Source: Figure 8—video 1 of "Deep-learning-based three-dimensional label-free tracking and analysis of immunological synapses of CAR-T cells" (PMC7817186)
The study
The authors use optical diffraction tomography, which maps refractive index in 3D without labels, and a neural network that separates touching cells, to follow the junction (immunological synapse) between living human CAR-T cells and target cells.

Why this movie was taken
It belongs to a comparison of target cells with and without CD19, the antigen recognised by the CAR. Here a CD19-specific CAR-T cell (CART19, blue) is filmed with a K562 leukaemia cell that lacks CD19 (purple). There is no fluorescence: the hues identify the segmented cells, and shades within each cell come from rendering by refractive index, which rises with protein density, and its gradient. The paper does not name the red/pink patches. Single 3D-rendered view along z; box axes run roughly -20 to 20, probably µm (unit not printed). 101 time points, about 5 s apart by the printed clock, for just over 8 min. What clock zero marks is not stated.

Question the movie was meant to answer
How does a CAR-T cell behave towards a target cell without the antigen, and what contact, if any, do they make over time?

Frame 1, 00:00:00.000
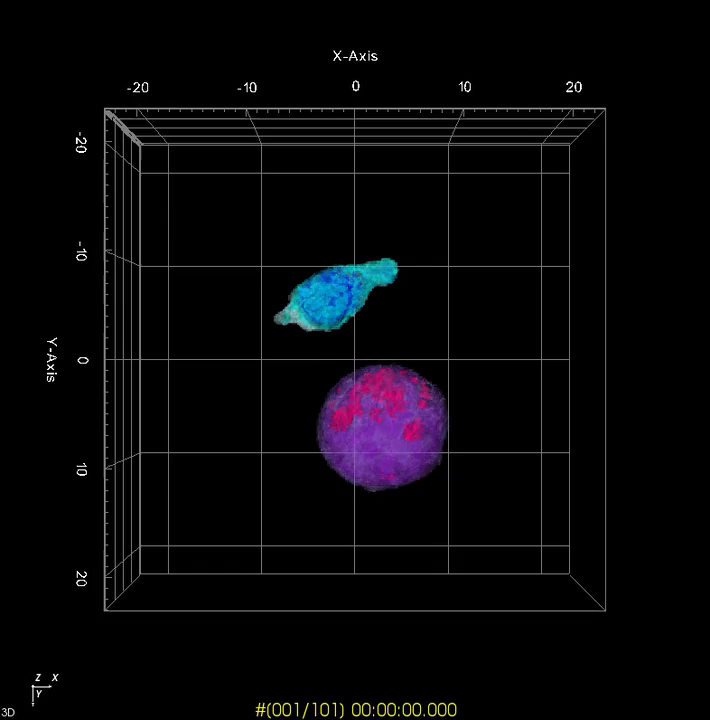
The CAR-T cell is polarised and not touching its potential target. Its body tapers into a blunt protrusion at one end and a small knob at the other, which is the elongated form of a crawling T cell, where actin pushes out a front and myosin squeezes a trailing uropod. One frame cannot say which end leads, and neither points straight at the K562 cell. The large rounded area of different refractive index filling its body is probably the nucleus, with little cytoplasm around it.

The K562 cell is larger, about 12 µm across if the axes are in µm, and nearly spherical, as expected of a non-adherent leukaemia cell. Its patches, gathered mostly on the side facing the T cell, mark a distinct refractive-index class, perhaps nucleoli or dense organelles. They cannot be taken as a response to the T cell, since a gap of several µm separates the two.

Normally, CD19 binding clusters the CAR, signals through its CD3ζ domain, and drives actin spreading, integrin adhesion and delivery of lytic granules across a synapse. This target offers no CD19, so the movie asks what remains: random crawling, brief probing, or antigen-independent adhesion, for example through LFA-1 and ICAM-1.

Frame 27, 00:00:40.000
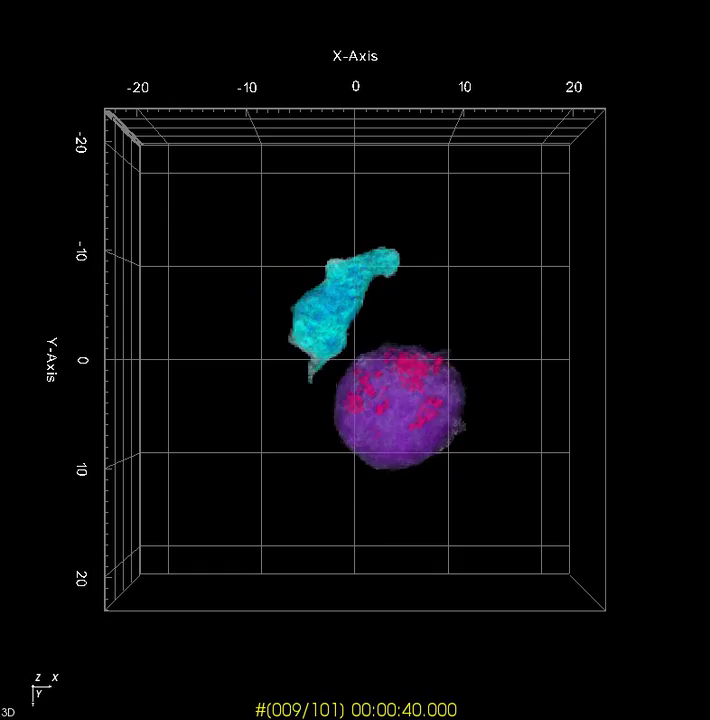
The CAR-T cell repositions by pivoting and reshaping, not by steady crawling. Its blunt protrusion stays almost in place, probably stuck to the substrate, while the body first stretches away from it, then shortens and swings toward the K562 cell between about 15 and 25 s. The free end shifts several µm in those 10 s, faster than T cells usually crawl, so myosin contraction around a fixed attachment, or retraction and regrowth of the tip, is more likely. That end now carries a thin process, perhaps a probing extension or a retraction fibre.

At 30 and 35 s the two cells lie within about 0.5 µm, but a dark strip still separates them in projection, so no contact can be resolved; only processes too thin to see could bridge it. No broad, flattened interface forms, so there is no sign of a stable synapse.

The K562 cell, which had moved 0.6 µm or less per 5 s until then, jumps about 2.5 µm between 35 and 40 s and its patches rearrange, suggesting that it rolls. The timing makes an unseen push possible, yet it slides partly past the T cell instead of straight away, so a current would also fit. The small surface projections, visible by 30 s, are not evidence of injury.

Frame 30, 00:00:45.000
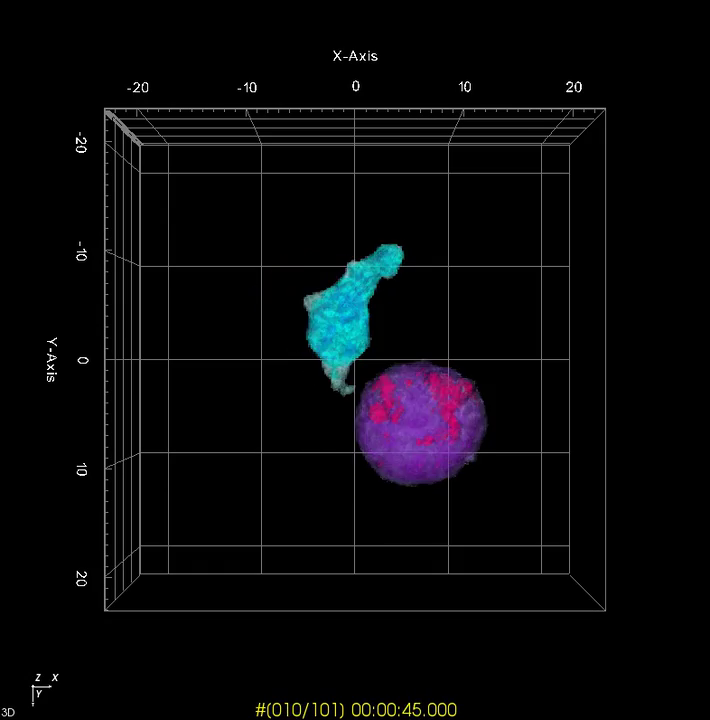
The CAR-T cell keeps swinging about its nearly stationary blunt protrusion, which supports the idea of attachment there. The body moves 1-2 µm toward the K562 cell's side, and the thin process at the free end becomes broader and hooked, its tip now bending toward the K562 surface. The tip shifts nearly 4 µm in 5 s, faster than actin polymerisation normally extends a protrusion, so the swinging body probably carries much of that movement, with reshaping of the process adding to it. Its pale rendering fits a thin, flexible extension, and the bend alone does not show target sensing.

The K562 cell jumps again, by about 2.7 µm and almost directly away from the tip, and its patches rearrange while it stays round, consistent with a loosely attached cell rolling. A gap of about 0.7 µm remains in this view, so no contact is visible. Two such jumps in 10 s, after much smaller steps before 35 s, make a brief push between frames plausible, but the T-cell body moves the same way, so a current carrying both would do as well. Nothing here resembles adhesion or a synapse.

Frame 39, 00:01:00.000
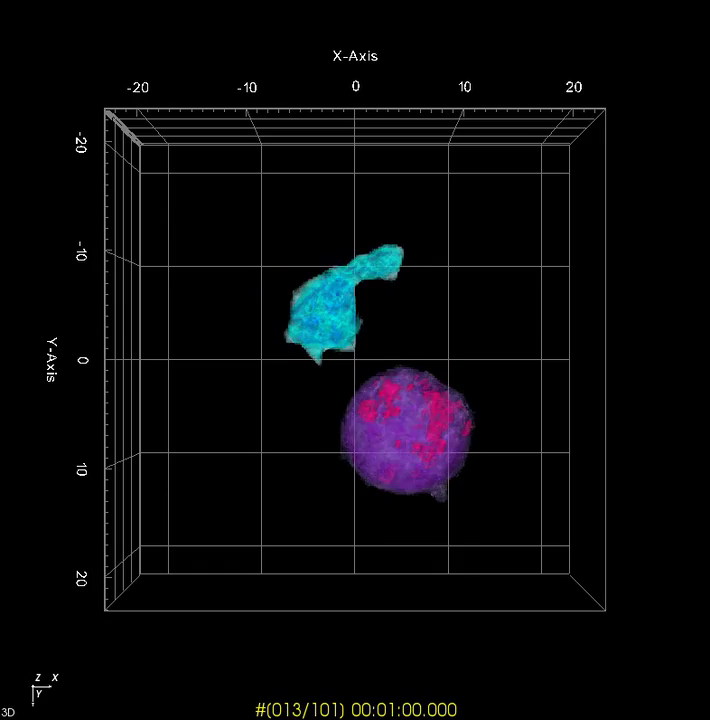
The CAR-T cell extends and withdraws short protrusions at its free end, which looks more like brief probing than commitment to a target. By 50 s the hooked process has shrunk to a stub while the body bulges toward the K562 cell. By 55 s the end has spread into two pale-edged lobes, one meeting or nearly meeting the K562 surface. Five seconds later the lobes are gone, leaving a small spike and a gap of about 3 µm. Actin probably builds these low-density lobes, and loss of actin support with myosin contraction could pull them back this quickly.

The blunt protrusion stays put as its neck narrows. With protrusive activity at the opposite end, it may be an anchored uropod, although no net crawling confirms that polarity.

Any touch lasts less than about 10 s and leaves no spread interface or tether, consistent with no CD19 to sustain adhesion. The K562 cell shifts slightly but largely keeps its patch pattern from 50 s, so drift or a light nudge now fits better than much rolling.

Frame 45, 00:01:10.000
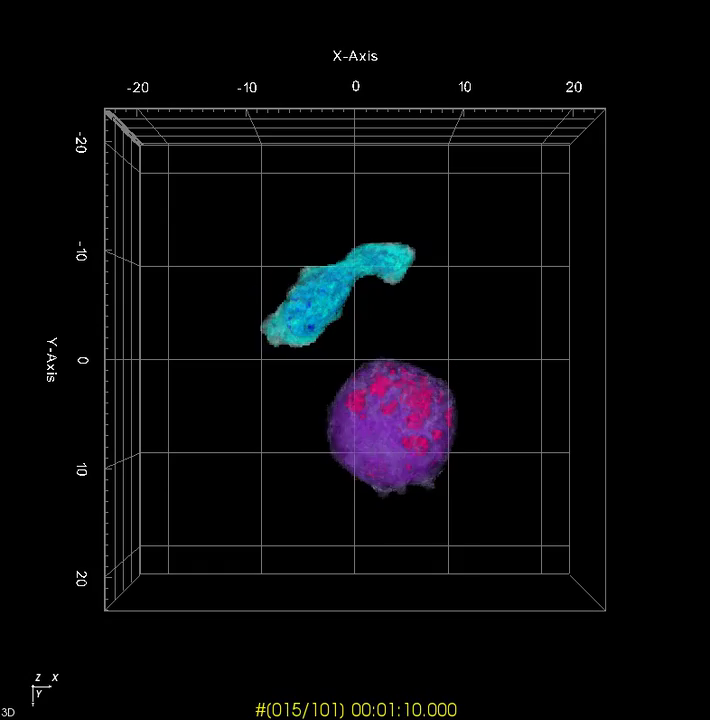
The CAR-T cell turns its active end away from the K562 cell, so the earlier probing has not led to engagement. At 65 s its tip is still blunt and directed toward the target, but low-density lobes have already formed on the body's far side. By 70 s the body has narrowed and swung away, ending in one such lobe, and the gap has doubled from about 2.5 to 5 µm. New actin protrusions on the far side, with myosin contraction withdrawing the old tip, would explain this order. Without CD19, nothing may bias protrusion toward the target, although chance turning looks the same.

The blunt protrusion also lengthens by about 1 µm and grows a pale-edged lobe, so it is not a passive anchor; this weakens the uropod reading. The cell may be pulling between two ends without a settled front.

The K562 cell moves about 1.5 µm, toward the CAR-T cell's side. A push would not do that, and no tether is visible, so drift with slight rolling is likelier.

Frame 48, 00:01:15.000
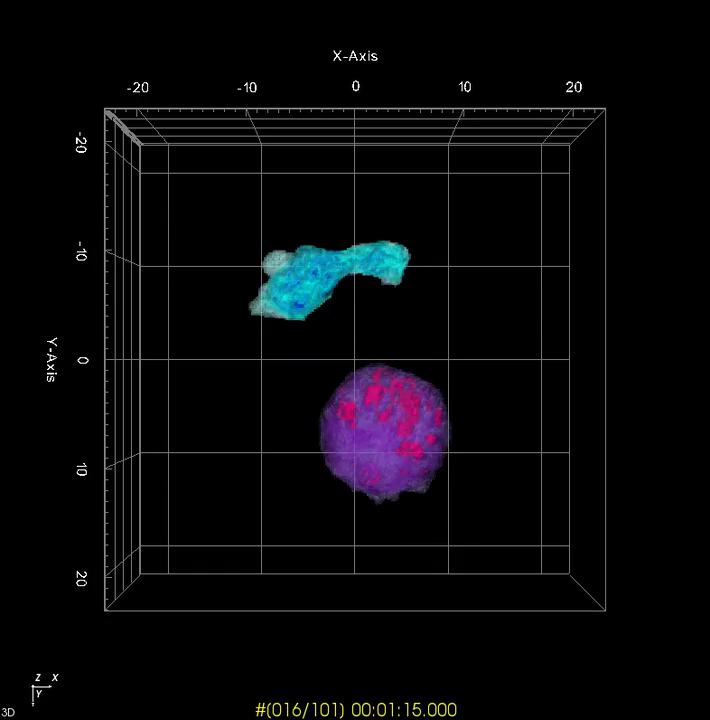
The CAR-T cell continues to swing away from the K562 cell and pushes out two low-density protrusions on its far side. One is smooth, round and about 2-3 µm wide, and it appears within 5 s beside the body. This speed and shape suggest a bleb, in which myosin-driven pressure pushes membrane off the actin cortex and dilute cytoplasm fills it, so actin need not drive every pale lobe, as I proposed earlier. The other is pointed and extends from the existing pale tip, which fits actin-driven spreading better.

The body moves about 2 µm as the cell straightens, while the blunt protrusion shifts only about 0.5 µm toward it and stops lengthening. That fits a pivot around an attachment, without a clear crawl.

The gap widens to roughly 6-7 µm, with no tether. The K562 cell shifts less than 1 µm and keeps most of its patch pattern, as expected from drift with little rolling. The T cell is disengaged, but its direction could still be chance.

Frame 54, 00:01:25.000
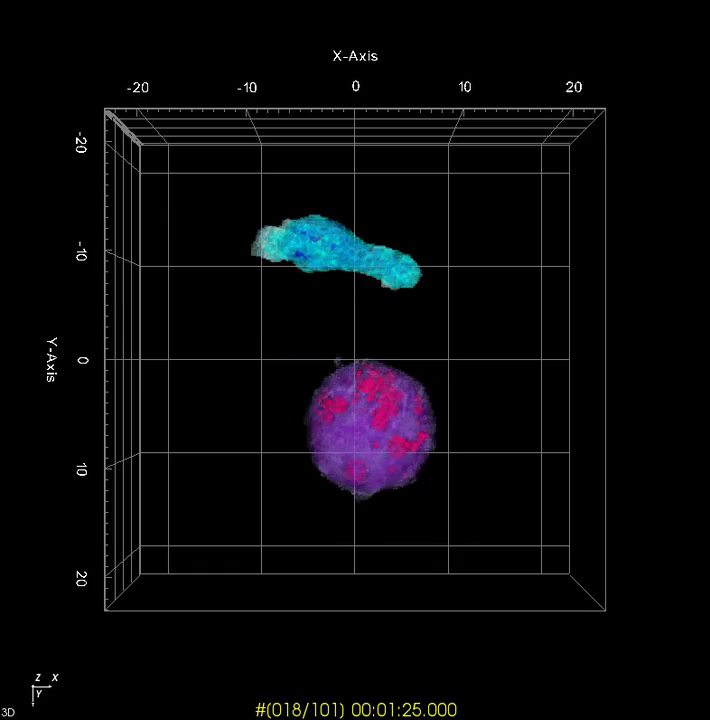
The CAR-T cell gathers its scattered protrusions into one low-density cap and straightens into a spindle, repolarising rather than engaging the target. At 80 s the pointed process reaches about 1-1.5 µm farther, while the suspected bleb is partly joined to the body by a pale margin. By 85 s neither is separate. Myosin-driven retraction of the process and actin refilling of the bleb could explain this, although the cap may also be the old process swung round.

The dense body, probably carrying the nucleus, shifts about 4 µm away from the K562 cell over 10 s as the neck thickens. The opposite end moves 1-2 µm outward and tilts slightly toward the K562 cell, so it is not a fixed pivot as I suggested; its attachment is loose, or the hold lies nearer the neck.

A gap of about 7 µm remains. The K562 cell moves more than 1 µm, mostly after 80 s, with little rolling, consistent with drift rather than pulling.

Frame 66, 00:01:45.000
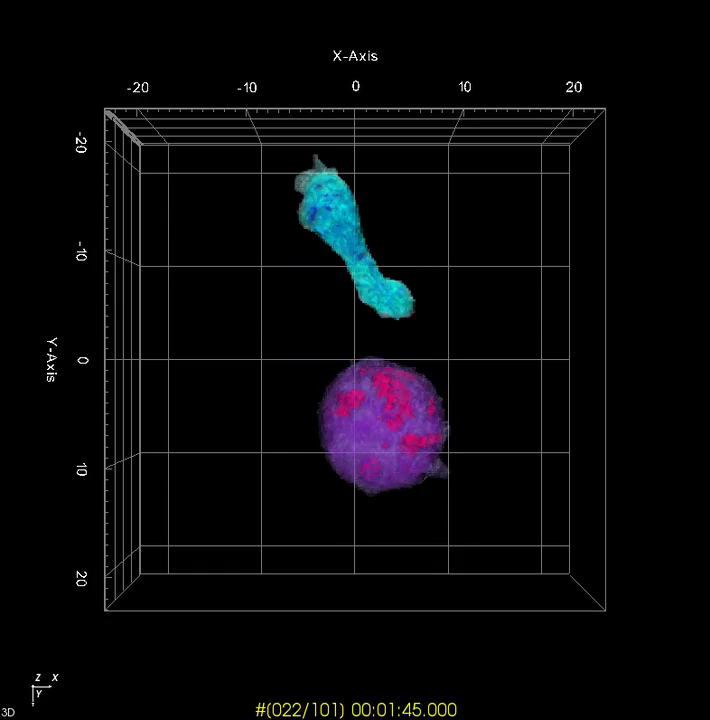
The CAR-T cell builds and loses another lobe, then rotates without engaging the target. From 85 to 95 s its low-density cap narrows, then broadens into a lobe, roughly parallel to the K562 surface. The lobe is joined to the body by a constriction. By 100 s most of it has gone and dense cytoplasm fills that end. Actin-driven spreading followed by failed adhesion, or contraction pushing the body into the lobe, could explain this.

The cell then turns by about 45° in 10 s, its capped end swinging away while the blunt end moves toward the K562 cell. Opposite motion of the two ends places the turning point near the neck, supporting a hold there, although a barely attached cell turned by flow would look similar. The neck thickens, then thins again by 105 s.

The gap halves to about 4 µm, but through rotation of the blunt end, with no protrusion reaching the target. The K562 cell drifts about 1 µm, keeping its patch pattern. It grows small projections on its flank, away from the T cell, while a thin one on its T-cell-facing side, present at 85 s, is gone by 105 s. Across several µm, contact is an unlikely cause of either.

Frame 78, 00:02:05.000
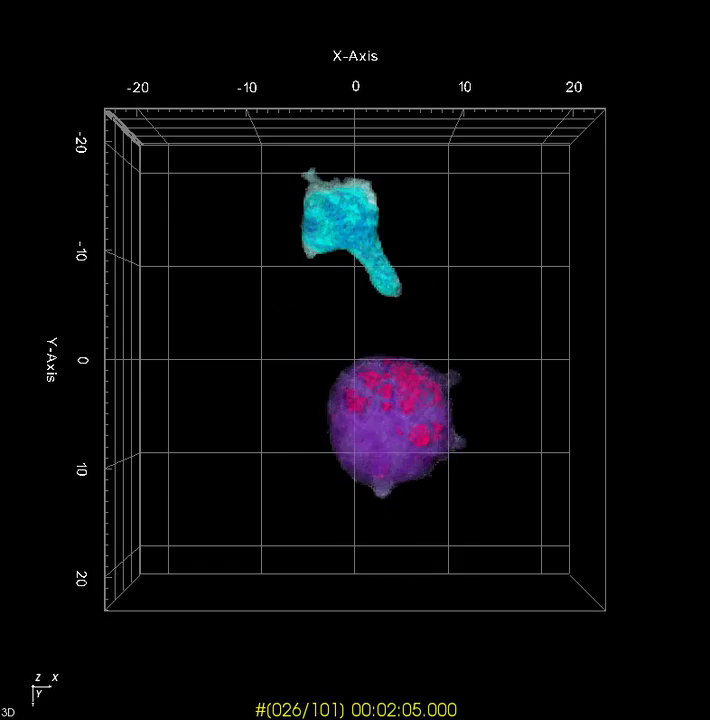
The CAR-T cell consolidates a front-rear shape that points away from the K562 cell. Its blunt end, a broad knob at 105 s, steadily narrows to a slim tail by 125 s and withdraws about 2 µm. Meanwhile, the body widens and becomes squarer, and low-density material spreads from one corner into a cap along the far side. Myosin contraction could drive tail contents into the body while actin builds a broad front, bringing back the uropod reading I had weakened. However, the cell shortens by about 3 µm and the far edge does not advance, so this is reshaping without crawling. A thin side process at 115 s, reduced to an apparently separate speck at 120 s, may be a retraction fibre.

With tail withdrawal, the gap reopens to about 5-6 µm, and no tether is visible. The K562 cell rolls slightly and grows several small, pale projections away from the T cell, so its outline is clearly rougher than in the first minute. Spontaneous blebbing or ruffling is likelier than injury, since any touch ended about a minute earlier, though a delayed response cannot be excluded.

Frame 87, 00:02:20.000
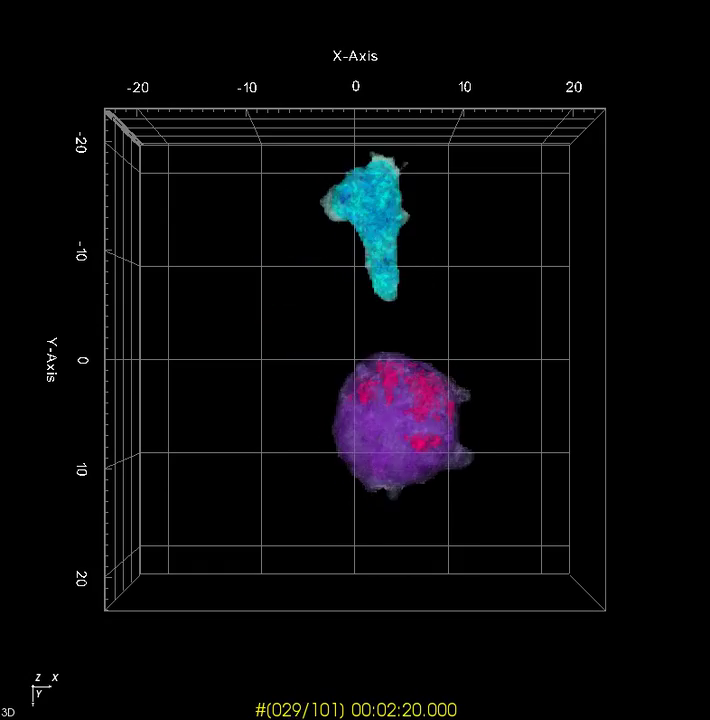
The CAR-T cell pushes out lobes on its far side, then swings that side into line with its tail, straightening without crawling. By 130 s the low-density cap has split into lobes at two corners, the larger reaching 1-2 µm. The body then swings about 3 µm into line with the tail, mostly between 130 and 135 s, and by 140 s dense contents occupy the far end, leaving a thin pale rim and a separate side lobe. Actin-driven spreading followed by contractile flow of cytoplasm could produce this. The cell's overall length stays close to 15 µm; only its dense contents reach about 1 µm farther, so it redistributes material more than it stretches.

The tail tip moves only about 1 µm as the body swings, so the hold now seems to be at the tail tip rather than near the neck, as I proposed. A tethered uropod would fit. The tail also thickens, probably by receiving cytoplasm.

The tail now points at the K562 cell across about 5 µm, but through alignment, without contact. The K562 cell moves slightly and keeps most of its patches; a small projection on its T-cell-facing shoulder comes and goes, probably spontaneous ruffling or blebbing.

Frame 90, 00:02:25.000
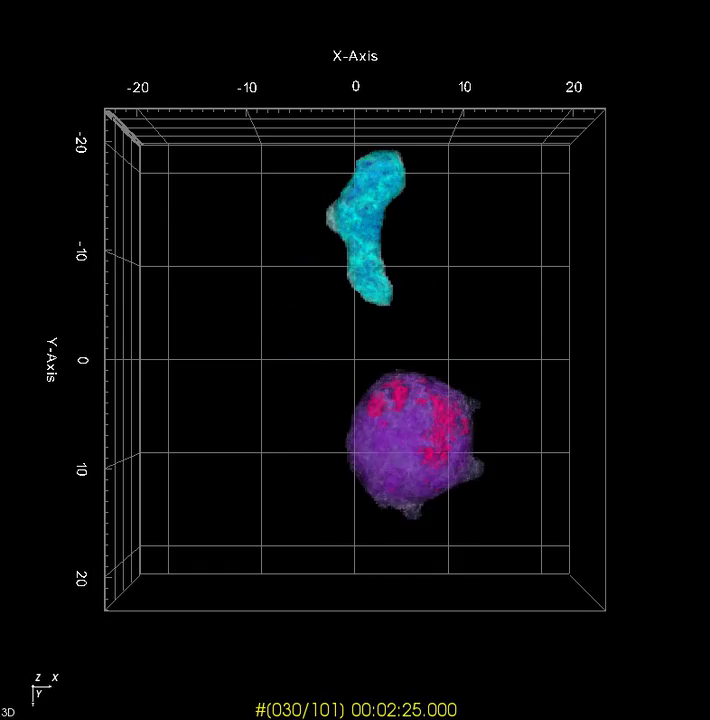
The CAR-T cell bends along its length while its tail tip holds almost still, again reshaping itself without crawling. The tip shifts only about 0.5 µm while the neck bows sideways by nearly 2 µm, which supports the hold at the tail tip. The broad far body narrows by about a third, and dense contents now fill its far end, replacing most of the pale rim and the small side bump. Myosin contraction squeezing cytoplasm into that end probably explains this. The far end now finishes in a straight cut, apparently the edge of the imaged volume, so how far it advances cannot be judged. The larger side lobe persists but sits about 1 µm closer to the tail, perhaps left behind as the contents move past it.

The K562 cell moves about 2.5 µm away, its patches and three projections travelling with it, so it drifts with little rolling. The gap widens to about 6-7 µm with no contact or tether. Since the T cell's middle bows in a different direction, uniform flow alone would not explain both movements.

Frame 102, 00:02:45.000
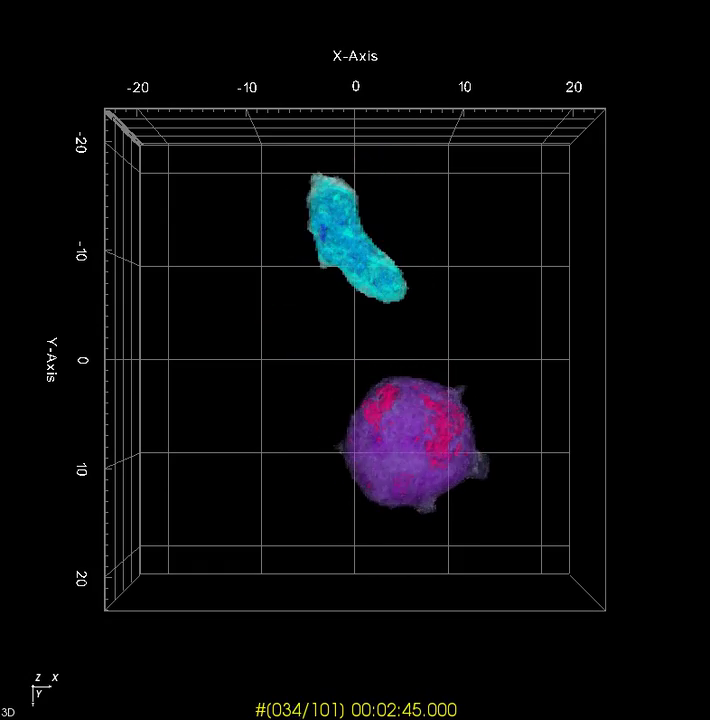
The CAR-T cell swings its far end sideways, then draws its dense contents back toward the tail, which calls its presumed front into question. By 155 s the body has straightened toward the tail's axis and the side lobe has shrunk to a spur where body meets tail; the far end is still cut off by the edge of the imaged volume. From 155 to 165 s, that spur and a small dense region in the body shift by about 3 and 4 µm, mainly toward the tail, the tail thickens, and the far edge comes back into view and retreats at least 2 µm under a low-density cap. Myosin contraction driving cytoplasm tailward would explain this. The cap could be new actin or just peripheral cytoplasm left by the withdrawing contents, so my front-rear reading is weaker and reversal is possible. The tail tip shifts only 1-1.5 µm sideways, still consistent with a hold there.

The K562 cell barely moves. One of its projections shrinks by 155 s and is back by 160 s, fitting spontaneous blebbing or ruffling across a gap of about 7 µm. There is no engagement.

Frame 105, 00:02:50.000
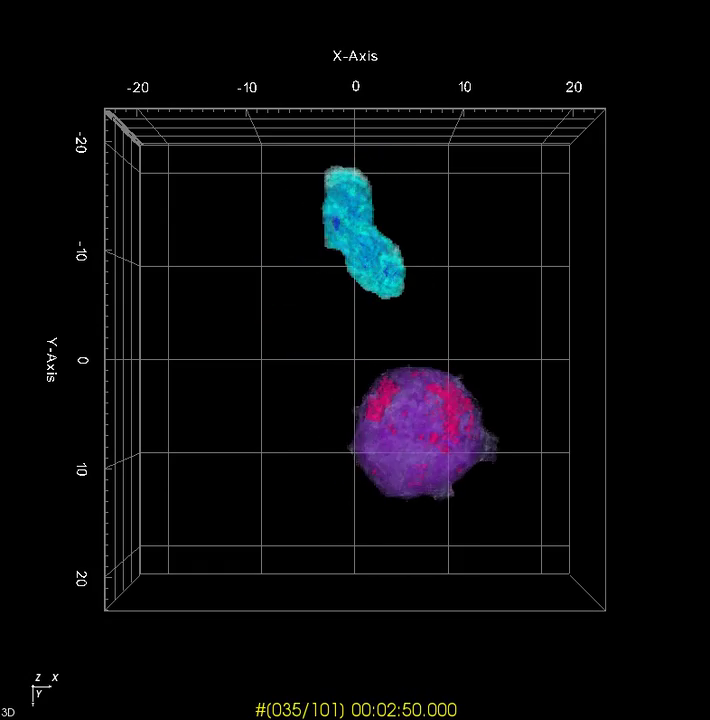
The CAR-T cell swings its far half back while its tail swells, so it now looks like two lobes joined at a narrower waist. The tail tip stays within about 0.5 µm, still consistent with a hold there, and the tail widens by roughly 1 µm. That supports cytoplasm entering the tail, probably driven by myosin contraction, although a rounder view of the tail could look similar. The dense spot and far edge shift together by about 1.5 µm, slightly away from the tail, so the tailward shift of the body has stopped. The low-density cap also thickens as that end edges outward by less than 1 µm, which fits fresh actin spreading better than mere residue. The front remains unsettled.

The K562 cell moves just over 1 µm in nearly the same direction as the T cell's far half, with slight turning. A shared current could do this, but the two cells' movements have been largely unrelated so far, so coincidence is likelier. The gap narrows slightly, to 6-7 µm, without any reach or contact.

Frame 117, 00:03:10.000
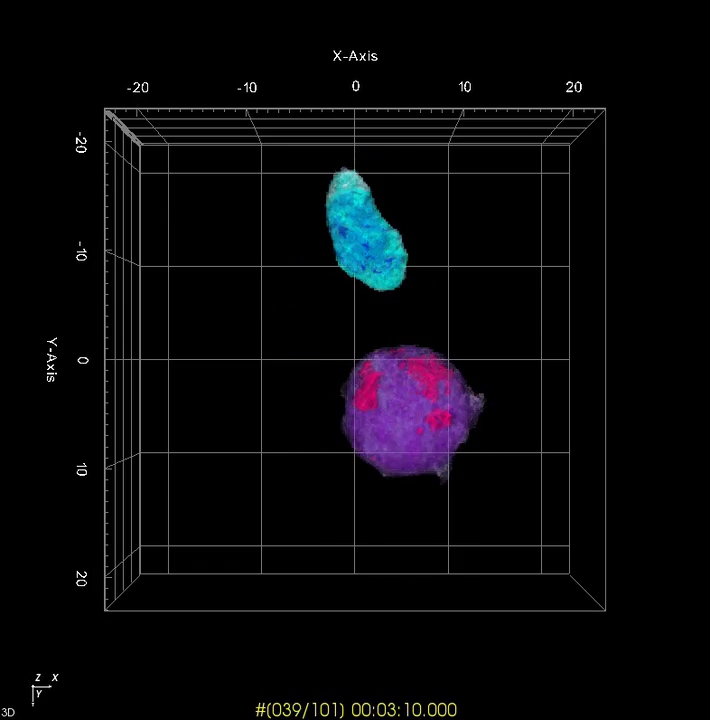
The CAR-T cell moves its bulk into the end I had called the tail, so its apparent polarity is reversing. The notch at its waist largely fills by 175 s. By 180 s the former far end tapers to a pale tip with a knob about 1 µm long, which is gone by 185 s, while the end nearer the K562 cell becomes broader and contains more dense spots. Myosin contraction squeezing cytoplasm toward that end could produce this in 10 s. The narrowing pale cap now looks more like a withdrawing rear than the fresh actin spreading I favoured last time, and the knob could be a retraction remnant or brief bleb.

The broad end does not advance; it retreats just under 1 µm, so this is not yet crawling or reaching toward the target.

The K562 cell instead moves about 2 µm, mainly toward the T cell in two small steps, and rolls slightly. That narrows the gap to about 5 µm, with no tether visible, so drift is likelier than attraction.

